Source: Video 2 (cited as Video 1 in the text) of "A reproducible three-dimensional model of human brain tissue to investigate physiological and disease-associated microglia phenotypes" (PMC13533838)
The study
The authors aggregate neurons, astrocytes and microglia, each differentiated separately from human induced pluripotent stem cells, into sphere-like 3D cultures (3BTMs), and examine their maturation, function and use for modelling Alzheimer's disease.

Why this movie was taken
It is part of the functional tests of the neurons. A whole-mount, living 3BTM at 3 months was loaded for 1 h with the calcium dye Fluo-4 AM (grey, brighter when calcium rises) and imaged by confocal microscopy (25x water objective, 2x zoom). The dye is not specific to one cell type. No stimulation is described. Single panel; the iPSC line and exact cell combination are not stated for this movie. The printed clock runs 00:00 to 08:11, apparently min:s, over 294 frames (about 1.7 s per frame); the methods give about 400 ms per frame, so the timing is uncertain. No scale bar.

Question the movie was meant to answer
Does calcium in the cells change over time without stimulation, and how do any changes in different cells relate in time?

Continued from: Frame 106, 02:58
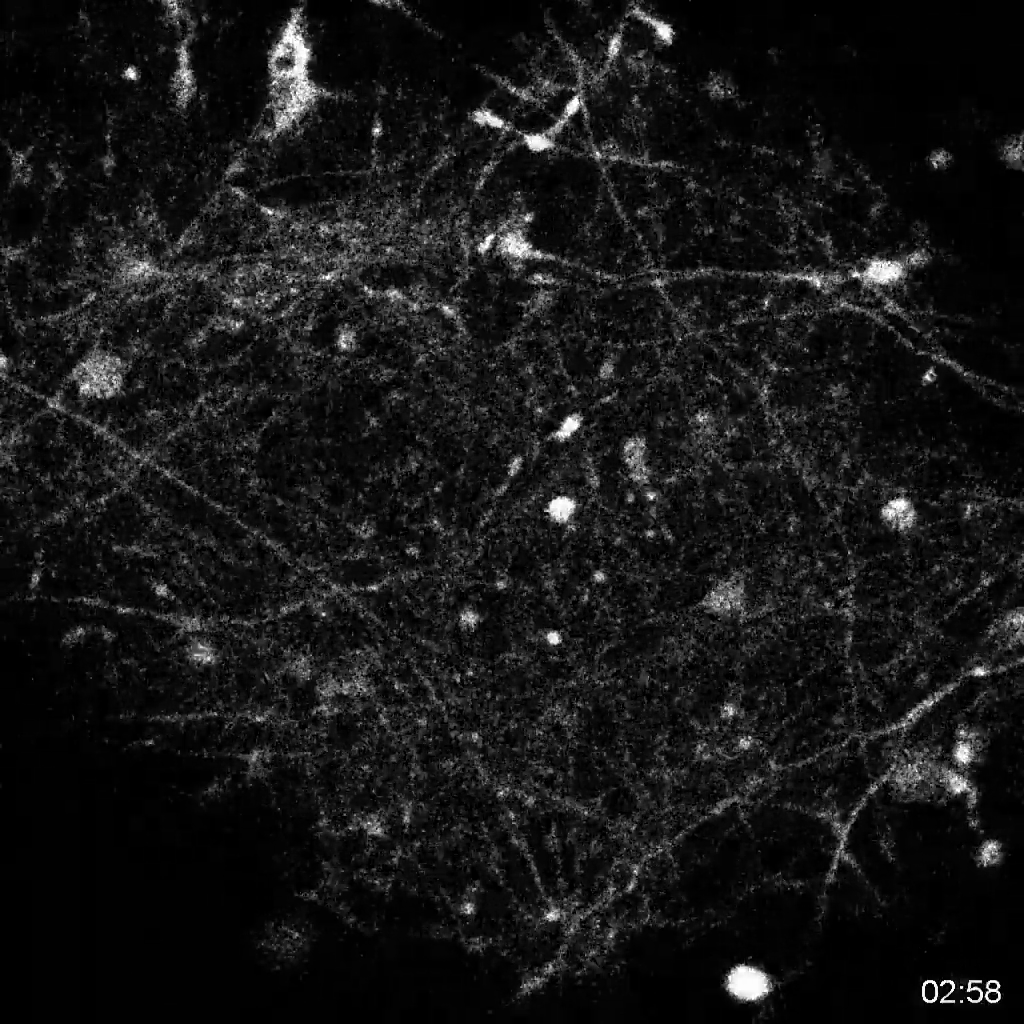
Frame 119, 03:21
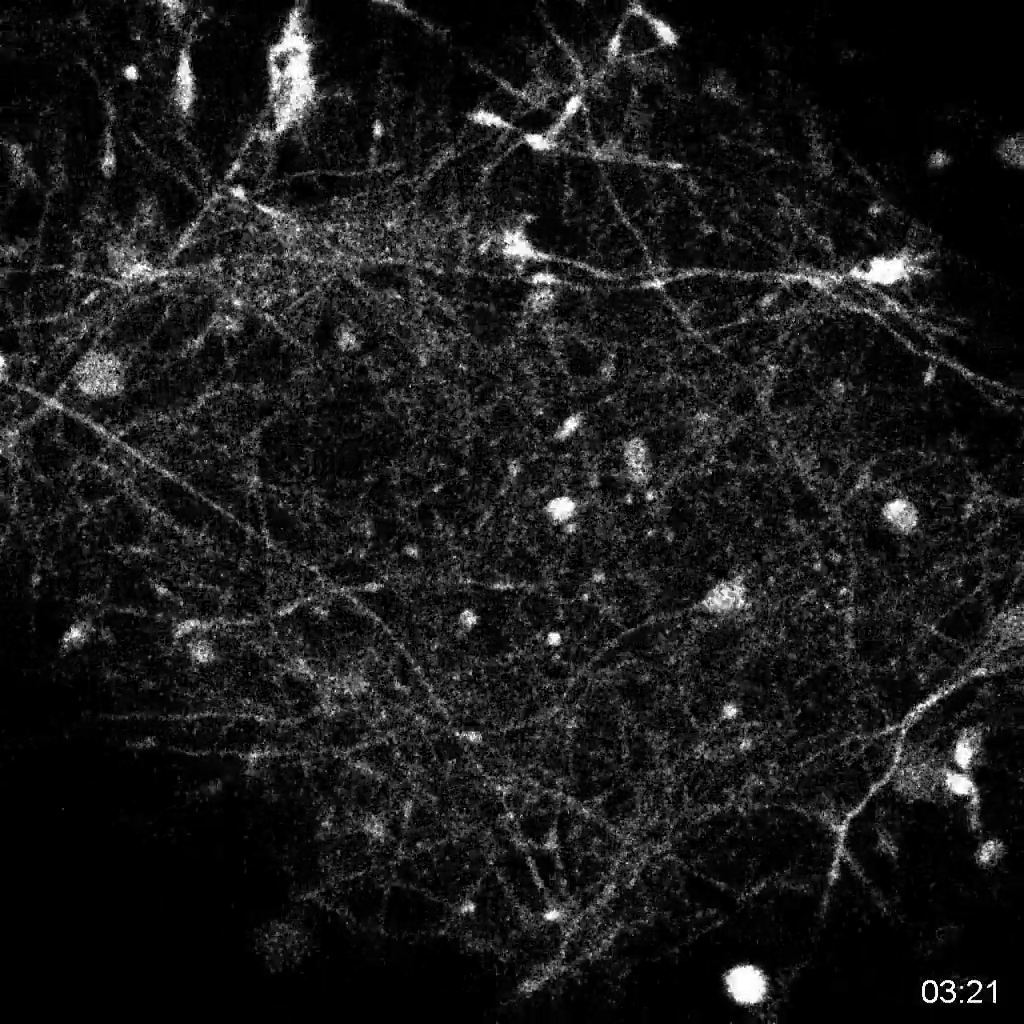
The network now fires its strongest and longest burst so far. Calcium doubles across the whole mesh at 02:59 and climbs to its peak at 03:03, eases by 03:06, rebounds slightly between 03:08 and 03:14, then falls steeply after 03:17, with some of the rise still to clear at 03:21. It stays above half its height for almost 20 s. The plateau suggests that clearance was being offset by renewed calcium entry, probably from reverberating synaptic excitation with slow NMDA-receptor currents, or from repeated bursts too close to separate.

The multipolar soma right of centre loads more gradually than the mesh, is brightest near 03:12 to 03:15 and clears more slowly. It is not alone: cell bodies beside the felt, at the end of the horizontal neurite, at the top left and at lower right all do the same. Large cell bodies therefore do participate, and probably sum calcium over the burst because of their volume.

The spindle-shaped body and its beaded neurite become dimmer late in the burst, while the mesh is still raised. They may be pushed slightly out of focus by tissue movement that accompanies prolonged firing. The round body near the centre shows no clear rise.

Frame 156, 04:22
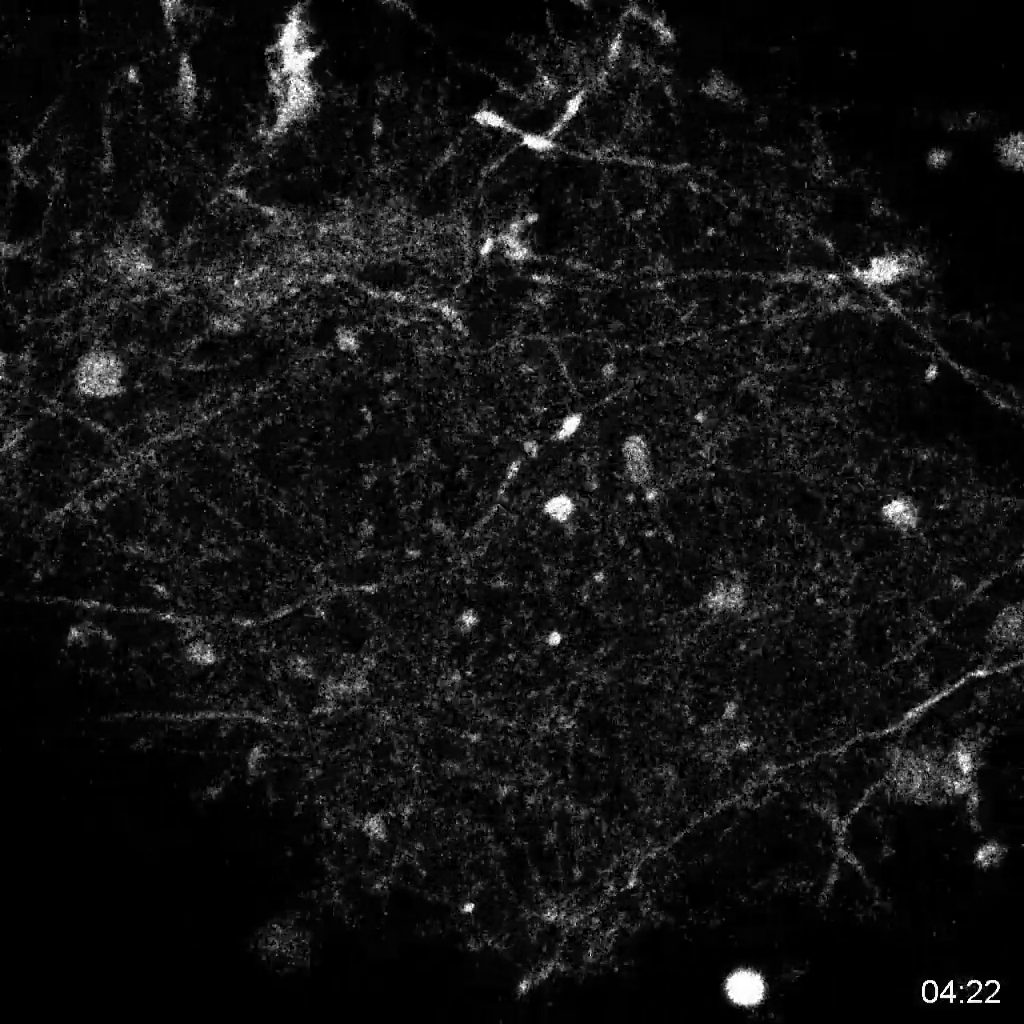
The network mostly rests after its strongest burst, but it is not silent. The mesh finishes clearing calcium by about 03:39, then gives four weak rises at 03:42, 03:50, 03:56 and 04:13, each about 15 to 35% and shared by the centre, lower and left tissue, each fading within several seconds. Recurrent synapses thus still recruit cells widely, but the bursts stay small and none grows. Depleted transmitter and lingering afterhyperpolarisation could hold excitation below full ignition.

The multipolar soma right of centre dims gradually to baseline, and the long descending neurite at left fades with it, both as expected from slow calcium clearance after heavy loading. Over the same tens of seconds the crossing neurite, the central beaded neurite and the spindle-shaped body, all dim after the burst, regain their brightness. They do so without any matching network burst, so tissue settling back into focus is the likelier reason.

The spindle-shaped body lies in line with smaller swellings on the beaded neurite, so it may be a large varicosity rather than the soma I proposed.

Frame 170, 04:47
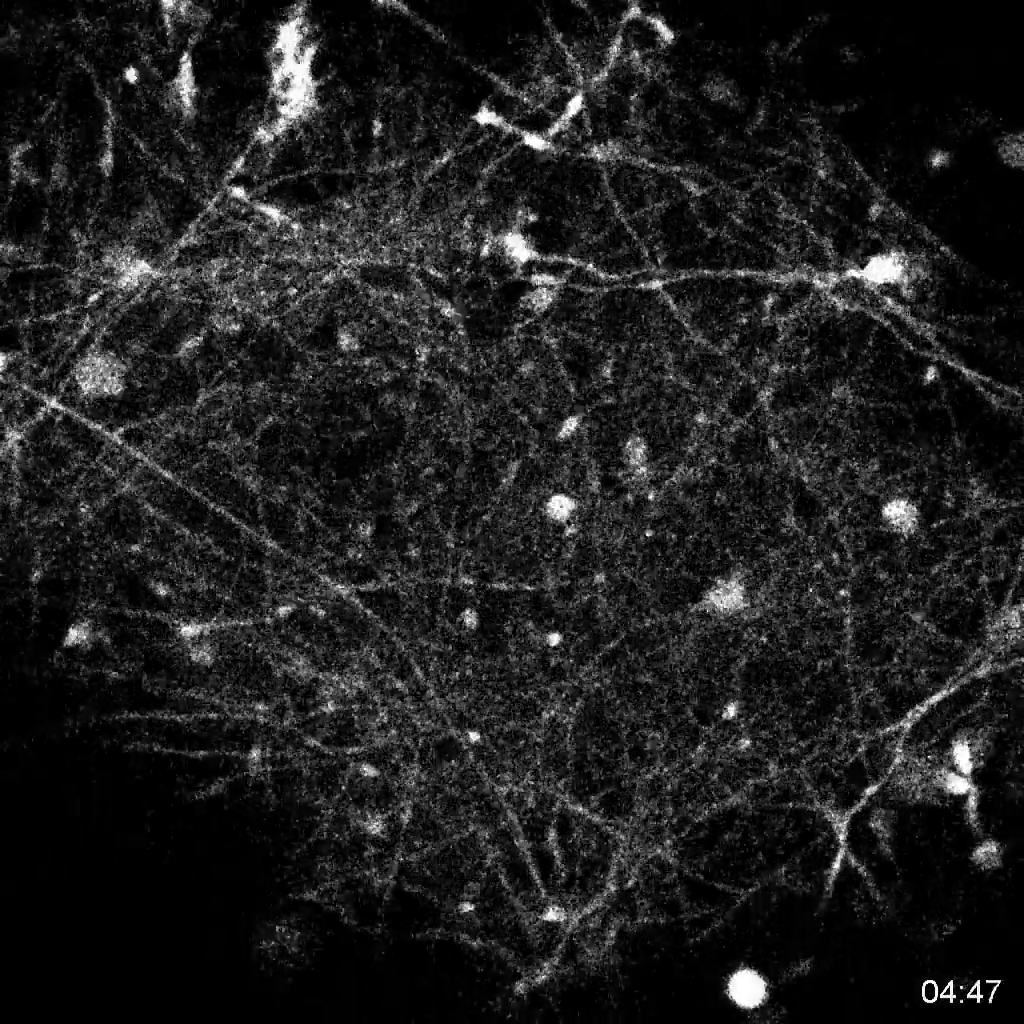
The network breaks its long rest with a burst about as strong and as long as the one that began at 02:59. Calcium in the mesh is low at 04:26, about triples across the whole field in one step by 04:28, stays high with small flickers until 04:41 to 04:44, then falls sharply by 04:47, lasting nearly 20 s. The lower tissue is nearer its full height than the upper at the first glimpse, but line-by-line scanning during a fast onset would give the same gradient, so no wave can be claimed. A single influx should decay steadily, so this plateau probably needs continued entry from reverberating synaptic excitation, or bursts too close together to separate. The preceding minute, with only weak events, may have refilled transmitter stores.

The multipolar soma right of centre brightens gradually, doubles by late in the plateau and remains bright at 04:47. The cell bodies beside the felt, at top left and at lower right load in the same slow way. The descending neurite at left also keeps climbing through the plateau and clears late, while the central beaded neurite holds at onset and loses contrast only by the end. The calcium rise therefore comes first, and any tissue movement follows it.

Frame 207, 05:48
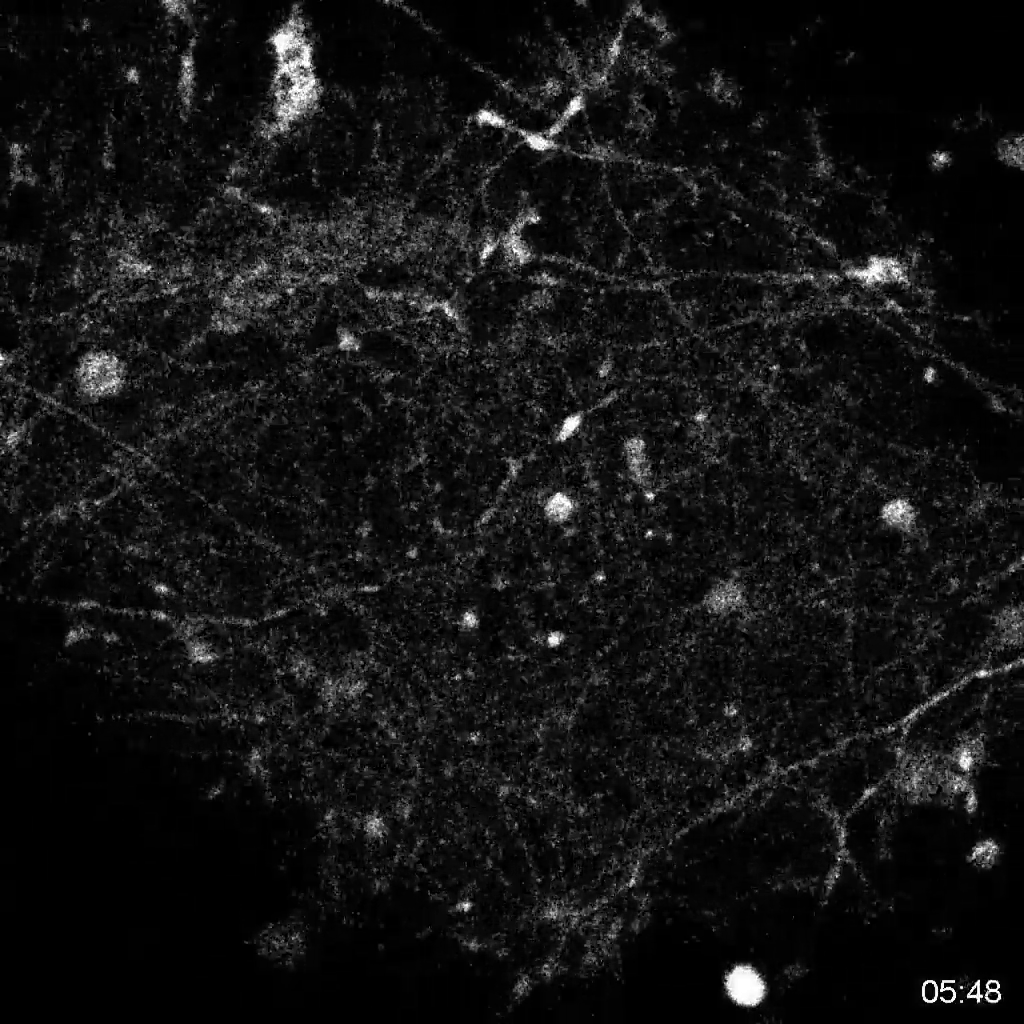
The dense upper-left felt now produces its own calcium wave while the rest of the network stays close to rest. The mesh keeps clearing until about 04:57. At 05:04 the end of the felt nearest the bright soma beside it more than doubles in signal, with a sharp outline; by 05:05 the middle has joined, and by 05:07 the far end and a process above, while the starting point is already dimming. The wave thus crosses the felt in about 3 s and is mostly gone by 05:18. The adjoining soma brightens from 05:05 and recovers by about 05:12.

A bounded, travelling rise within one spongy patch resembles calcium release spreading through an astrocyte's branches, and astrocyte signals can fill a whole cell territory (PMC9548438). A tight local neuronal cluster is the alternative. It brightens this patch more than the long burst did.

The wider network is not silent: weak shared rises follow at about 05:14, 05:25, 05:35 and 05:41, the 05:25 one by about a third. No strong burst occurs, which fits slow recovery after prolonged firing. The multipolar soma and left descending neurite return to baseline, while the beaded neurite and spindle-shaped body slowly regain brightness, as after the earlier long burst.

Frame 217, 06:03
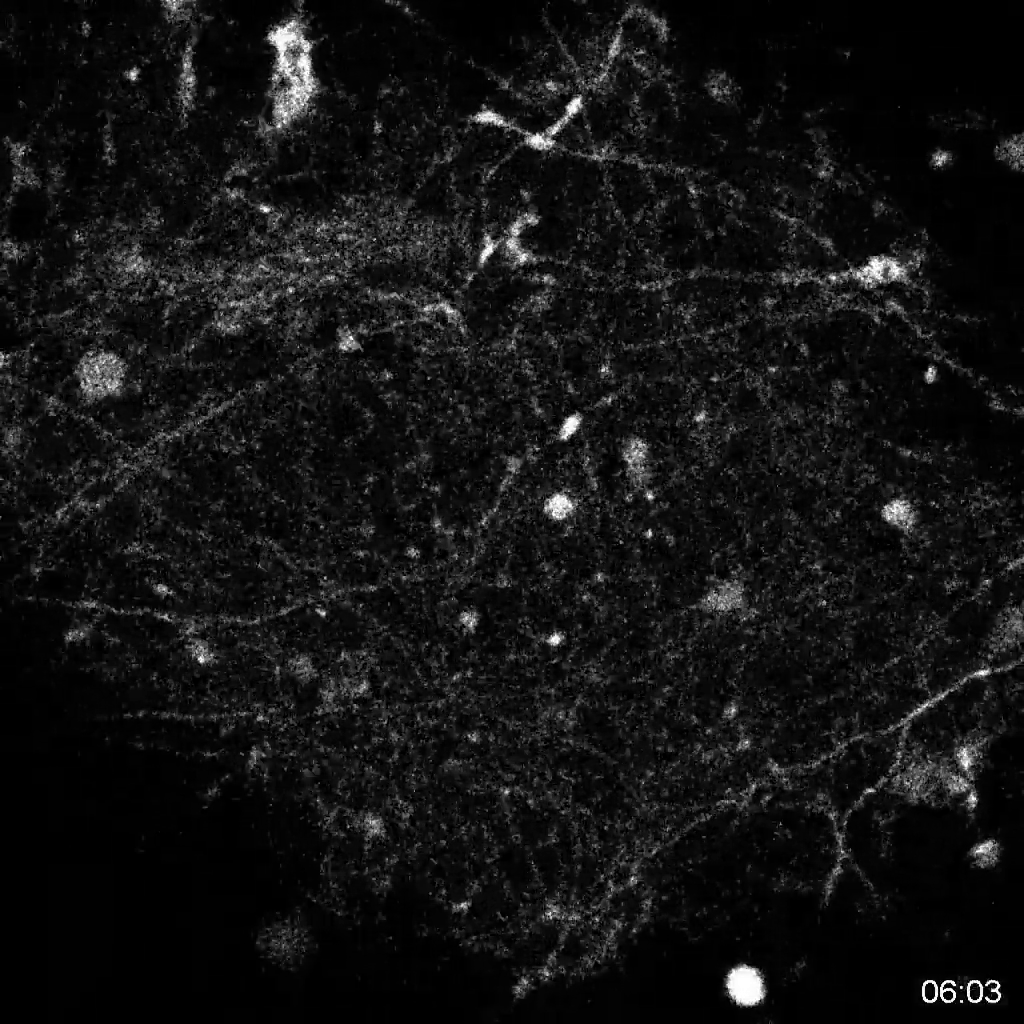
The network stays near rest with no strong burst, but one weak event interrupts it: calcium in the mesh rises by about a quarter across the whole field at 05:54 and drains by about 05:59, then stays low to 06:03. Its quick onset, slower fall and spread over every part of the tissue match the earlier weak bursts. The network can therefore still recruit itself, but not fully. The quiet since the long burst has passed a minute without a strong event, which fits slow recovery of transmitter stores and excitability, although low drive or chance could also explain it. The dense upper-left felt remains the brightest neuropil but produces no second local wave.

The neurite rising to the right at left becomes sharper by 06:03, while the descending one that follows network activity is faint. That is what a nearly resting network should look like, since the descending process has little calcium left to clear, and the rising one may also be settling into focus. The multipolar soma and the central round body hold nearly steady.

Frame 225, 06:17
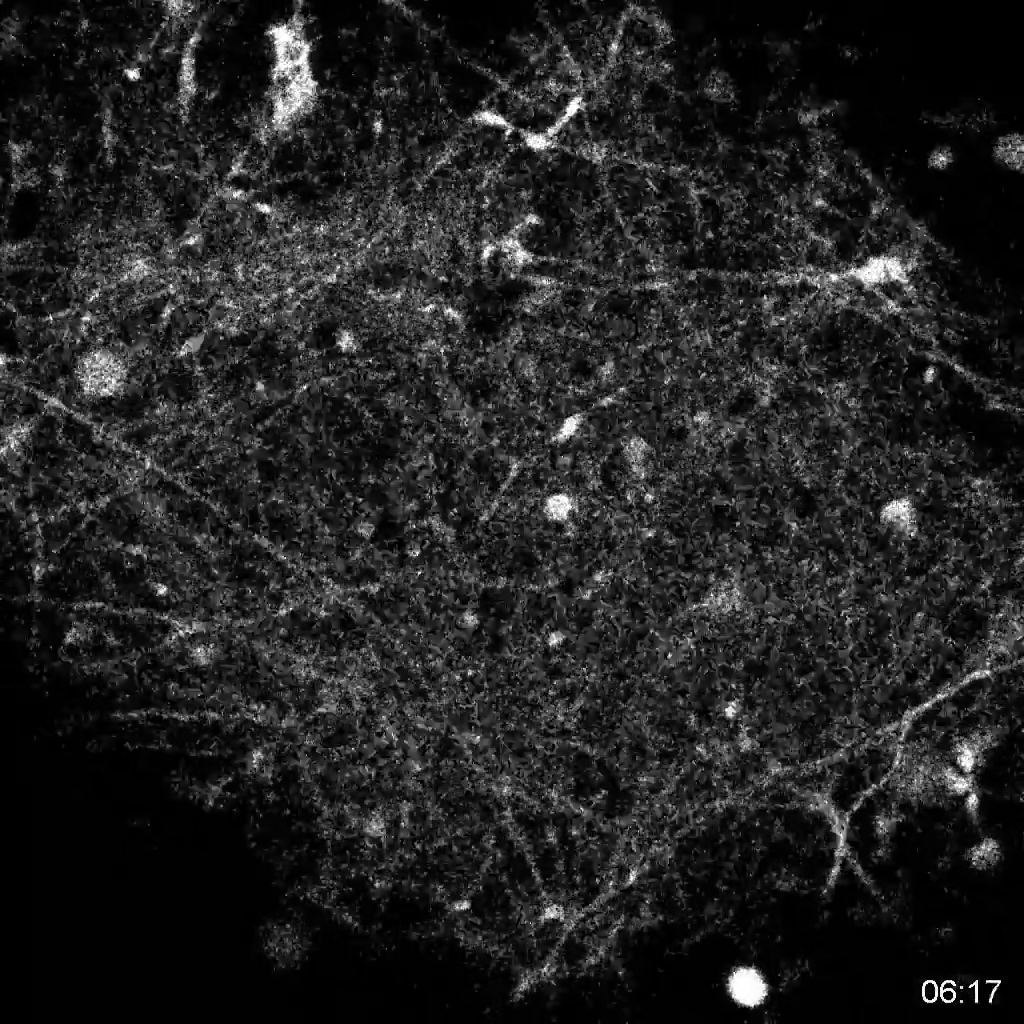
The network ends its long quiet with two field-wide bursts. Calcium rises by about two thirds across the whole mesh between 06:03 and 06:06, drains to near baseline by about 06:13 to 06:15, then doubles by 06:17. No travelling front is seen in either rise, which again fits rapid synaptic recruitment. About 80 s have passed since the long burst with only weak shared rises and the local wave in the felt, consistent with slow recovery of transmitter stores and excitability. This is the third weak-then-strong pair about 11 to 15 s apart. The smaller burst may leave reserves for the next, or residual presynaptic calcium may facilitate release; chance is also possible.

The multipolar soma barely changes, so a brief burst may load too little calcium to show there, yet the cell bodies beside the felt, at the end of the horizontal neurite and at lower right do brighten. The descending neurite at left reappears with each burst, as it did at the 04:28 onset, while the rising one beside it merely loses contrast against the brighter felt. That repeated pairing is best explained by calcium in the descending process.

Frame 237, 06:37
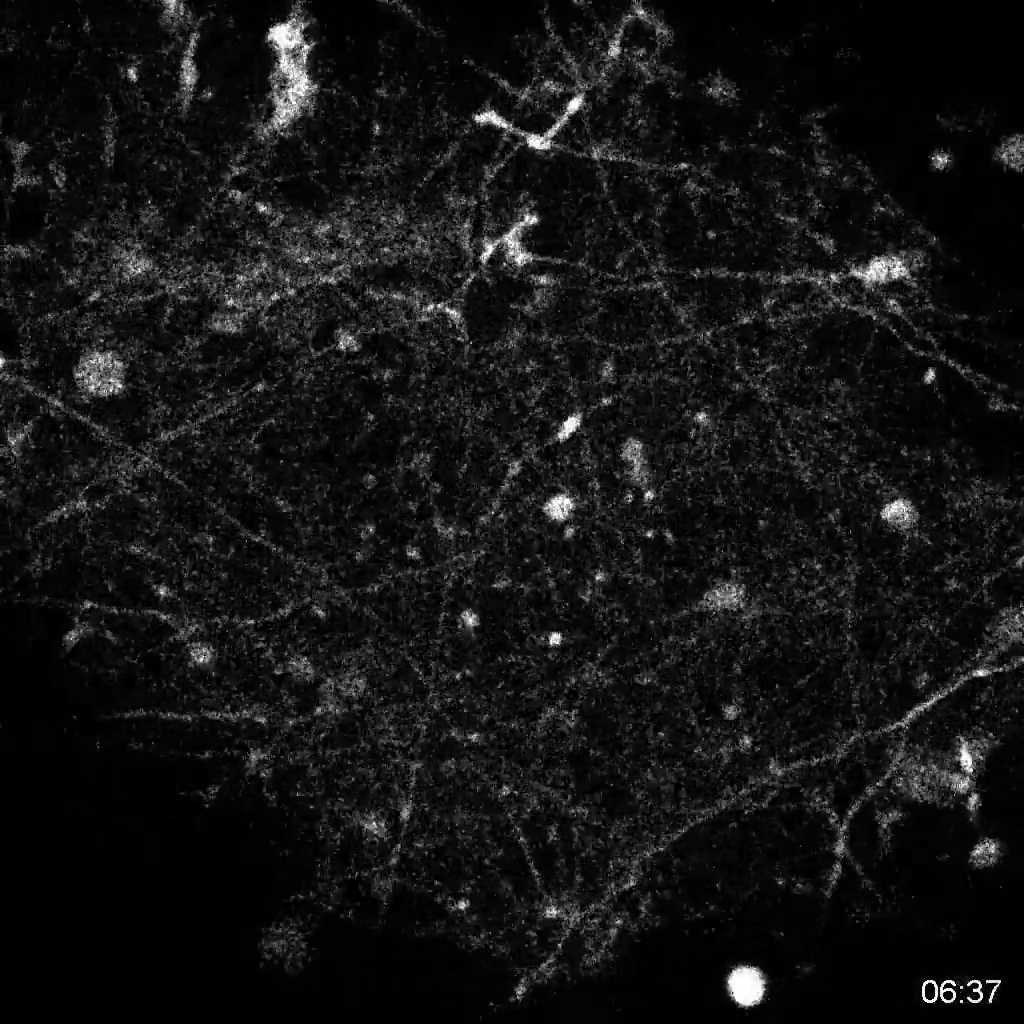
The network resets after its second burst, with calcium in the mesh falling fastest between 06:17 and 06:23 and then settling near baseline by 06:33 to 06:37. There is no plateau like the one from 04:28 to 04:44, so entry probably stopped soon after ignition, leaving pumps, Na⁺/Ca²⁺ exchange and ER uptake to clear the load. A slight shared lift around 06:28 to 06:31 is too small to call a burst. The dense upper-left felt again keeps the most signal, perhaps because it has more loaded processes or some residual local activity.

The multipolar soma stands out more by 06:23, mainly because the felt around it dims; its own signal had barely risen. The cell bodies that did respond recover over about 6 to more than 20 s, more slowly than the mesh. Two crossing neurites at left are both distinct at 06:33: the descending one probably still holds some of its calcium, and the rising one is no longer masked by an active mesh. The central round body holds steady.

